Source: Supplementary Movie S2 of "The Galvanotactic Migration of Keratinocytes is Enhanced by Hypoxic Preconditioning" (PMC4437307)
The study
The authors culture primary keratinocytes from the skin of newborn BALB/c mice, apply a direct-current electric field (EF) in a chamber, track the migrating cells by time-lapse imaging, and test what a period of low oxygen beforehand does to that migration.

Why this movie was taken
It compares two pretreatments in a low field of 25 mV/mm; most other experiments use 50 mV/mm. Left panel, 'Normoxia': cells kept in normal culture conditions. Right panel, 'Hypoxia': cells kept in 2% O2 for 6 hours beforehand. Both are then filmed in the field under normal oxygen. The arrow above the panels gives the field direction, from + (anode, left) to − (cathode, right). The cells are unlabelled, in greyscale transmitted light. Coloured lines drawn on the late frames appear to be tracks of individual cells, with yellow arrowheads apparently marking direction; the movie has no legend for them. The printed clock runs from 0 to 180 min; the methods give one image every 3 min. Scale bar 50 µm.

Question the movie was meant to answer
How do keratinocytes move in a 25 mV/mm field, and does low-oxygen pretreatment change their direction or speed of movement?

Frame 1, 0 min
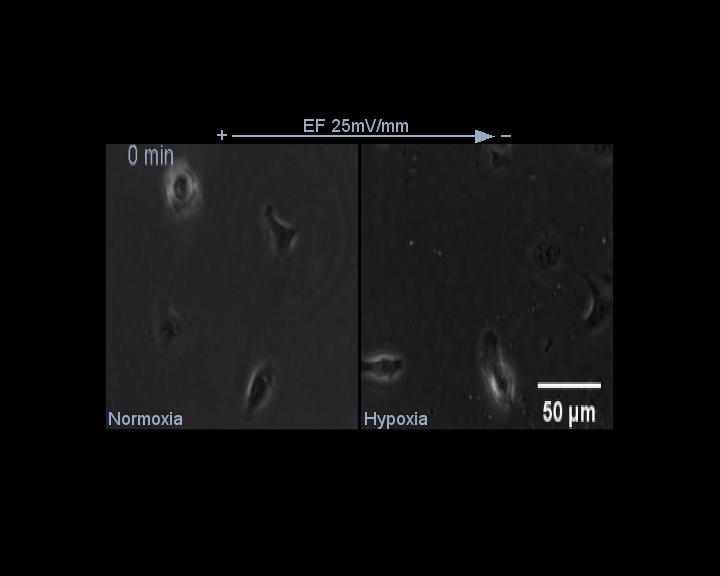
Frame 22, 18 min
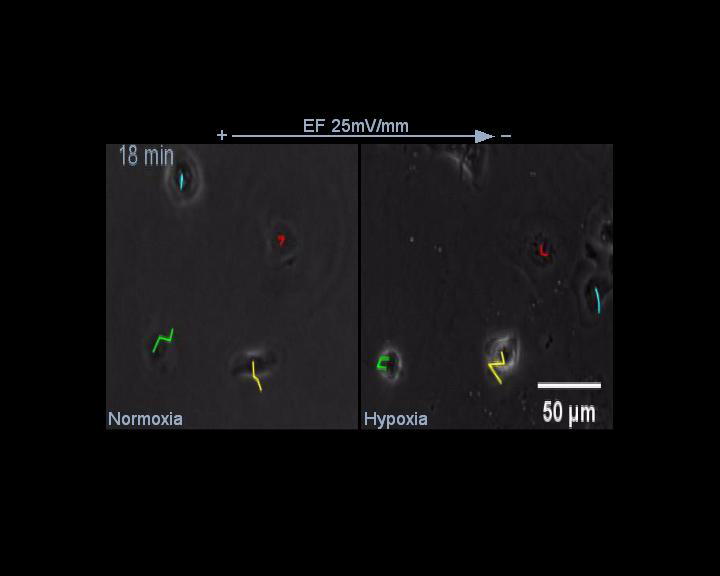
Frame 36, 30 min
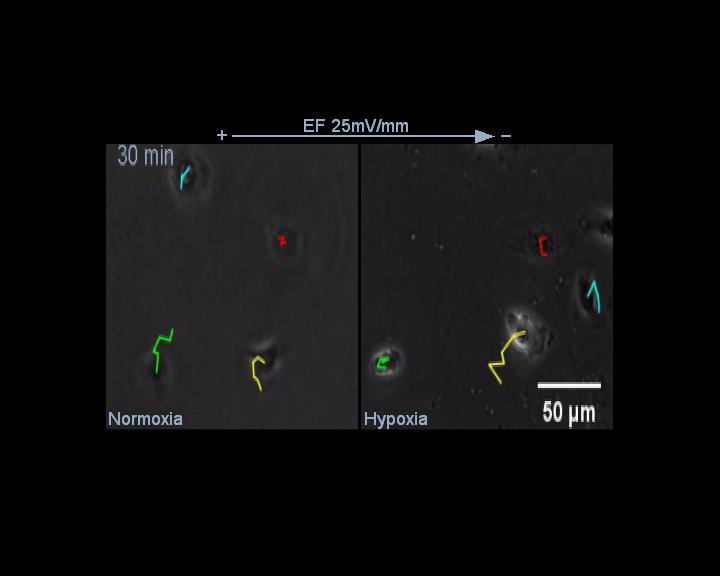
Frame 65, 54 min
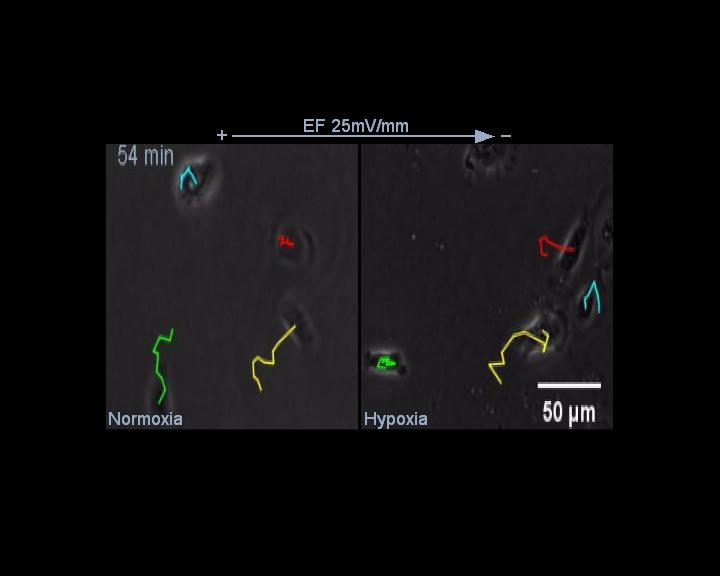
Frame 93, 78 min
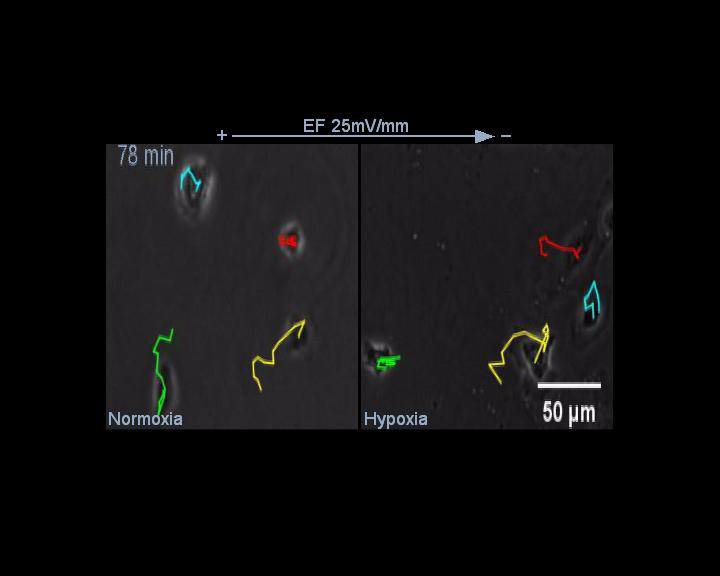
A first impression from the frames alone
Cathodal gain in the pretreated group could be convergence on neighbours, because the cells sit mainly on the cathodal side. Seen: the zigzagging cell ends close beside the looping cell. The granular cell moves toward the border where untracked cells come into view (about 15-36 min and after about 141 min). The most anodal cell's late run narrows its gap to this group. Normoxic cells start more dispersed and stay so. Established: epithelial cells can be biased by neighbour contact, soluble signals or deposited matrix. Inference: attraction to a cluster would give both cathodal gain and a shared cross-field component, which a field along one axis does not predict. Counter-evidence: the zigzagging cell sometimes moves away after lying against its neighbour.

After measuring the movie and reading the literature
Skin cells gather while drifting toward the cathode
The four low-oxygen-treated skin cells in this movie draw closer together as they move, and four cells cannot show why, but at twice the field strength six of six such cells with their tracked neighbours behind them still moved toward the negative pole, so attraction to neighbours is unlikely to be the whole cause.

What is missing comes first. The decisive test, cathodal motion at 25 mV/mm in cells whose neighbours all lie behind them, could not be met here: the one such cell, the looping cell, moved 11 um the other way. No movie reverses the field, and cells outside the crop are unknown.

The reader's observation partly holds. Three of four pretreated cells move toward the cathode, and mean pair distance falls from 109 to 80 um, while in the normoxic panel it rises from 93 to 108. Their moves align better with the nearest neighbour (0.64) than with the cathode (0.38). But four cells give at best P = 0.04, and P = 0.24 if simulated cells must stay inside the crop. Part of the shared upward motion is image drift, about 5 um, seen in fixed specks. The movie is also squeezed along the field axis relative to Fig 3, which exaggerates upward motion. The granular cell approaches the looping cell and then separates again.

The other movies, at 50 mV/mm, allow a better test. In three 2% O2 panels, six of six cells with tracked neighbours mainly on the anodal side moved toward the cathode, by 52 um on average; over five hypoxic panels it is 12 of 12, two of them by only 3-4 um. With neighbour direction held constant, 83 um of cathodal drift remains in 13 2% O2 cells, against -4 um in 11 cells without a field. The population figures agree: directedness is 0.47 at 25 mV/mm after pretreatment and near zero without a field. Attraction alone is therefore unlikely to explain the group's cathodal gain.

It may still contribute. Cells with neighbours on the cathodal side moved about twice as far (110 against 52 um), and attraction-like slopes appear in the field panels and weakly without a field. Cropping alone yields part of them. Beyond it, the 2% O2 panels end closer than expected (P = 0.003), and the five hypoxic panels P = 0.028, but their slopes do not reach significance (0.16). Normoxic and no-field panels were not run through that null, so specificity is untested. Larger clusters in electrotaxis are already reported for corneal epithelial cells (PMC12044391).

Positions are seen; galvanotaxis and attraction are inferred. The source paper analyses neither neighbours nor density in what I read; Fig 1 was not opened. Uncropped fields at 25 mV/mm with reversed polarity would settle it.

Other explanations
(1) Attraction to neighbours with no field response: about 5% for the 50 mV/mm panels, about 15% for these four cells. For: 109 to 80 um contraction, nearest-neighbour alignment 0.64, looping cell -11 um. Against: 6 of 6 test cells in 2% O2 at 50 mV/mm go cathodal; near-zero directedness without field in Fig 4I.
(2) Attraction or adhesion added to galvanotaxis: about 35% as a contributor. For: three 2% O2 panels (13 cells) end closer than a crop-limited null (pair P = 0.003; slope P 0.03 in x, 0.09 in y); five hypoxic panels (24 cells) pair P = 0.028. Against: slopes over five panels P 0.16 and 0.16, this panel's pair P 0.24. Normoxic and no-field panels were not put through this null, so it is not shown to be specific to low oxygen or to the field. Untracked cells and author choice of fields are not modelled.
(3) Cropping and selection: very likely contributes. With no attraction the null gives slopes of 0.28-0.37 in x and 0.16-0.21 in y for the 50 mV/mm panels, 0.13 and 0.13 here.
(4) Image drift: seen, about 3 um in x and 5 um in y; cannot change pair distances.
(5) Chance or position-dependent speed at n = 4: not excluded.

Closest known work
Nearest: PMC12044391 (opened, keyword passages). Human corneal epithelial cells at low density; contacts measured with and without a field; clusters generally larger in electrotaxis, which the authors suggest may come from cells moving the same way; 'stick and scatter' contacts. Same: sparse epithelial cells meeting during electrotaxis. Left as new: mouse keratinocytes after low oxygen, and the question whether gathering inflates cathodal gain, which I could not show.
PMC9582662 (opened, keyword passages): osteoblast model; directedness rises with density through alignment and repulsion, not attraction; anodal cells.
PMC4437307 (source, opened): cathodal gain, no neighbour analysis seen.
PMC8758332 (abstract opening only): hypoxia, ROS and keratinocyte EMT; no field mentioned there.

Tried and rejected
Automatic track reading by colour failed on retraced lines and colour cross-talk, so start and end positions were read by eye from gridded frames; expect errors of several pixels, more where tracks overlap. The ring fit for aspect failed. Background correlation is weak in the main movie (0.19-0.38), so Normoxia drift there was not corrected. Drift of up to 8 px in S1 and S3 was not subtracted; in x it is at most 3 px, and anodal in the S1 2% and S3 hypoxia + field panels, so correction would raise their cathodal moves. S5 drift was not measured. The x factor for S1/S3/S5 was assumed (1.35-1.4); without it the x drift is unchanged (+83 um). Pooled tests ignore dependence within panels. Imposed attraction was detected as a positive control (P 0.000-0.006). Not done: step-by-step regression, tracking of border cells, digitising Fig 3H, the crop-limited null for normoxic and no-field panels.

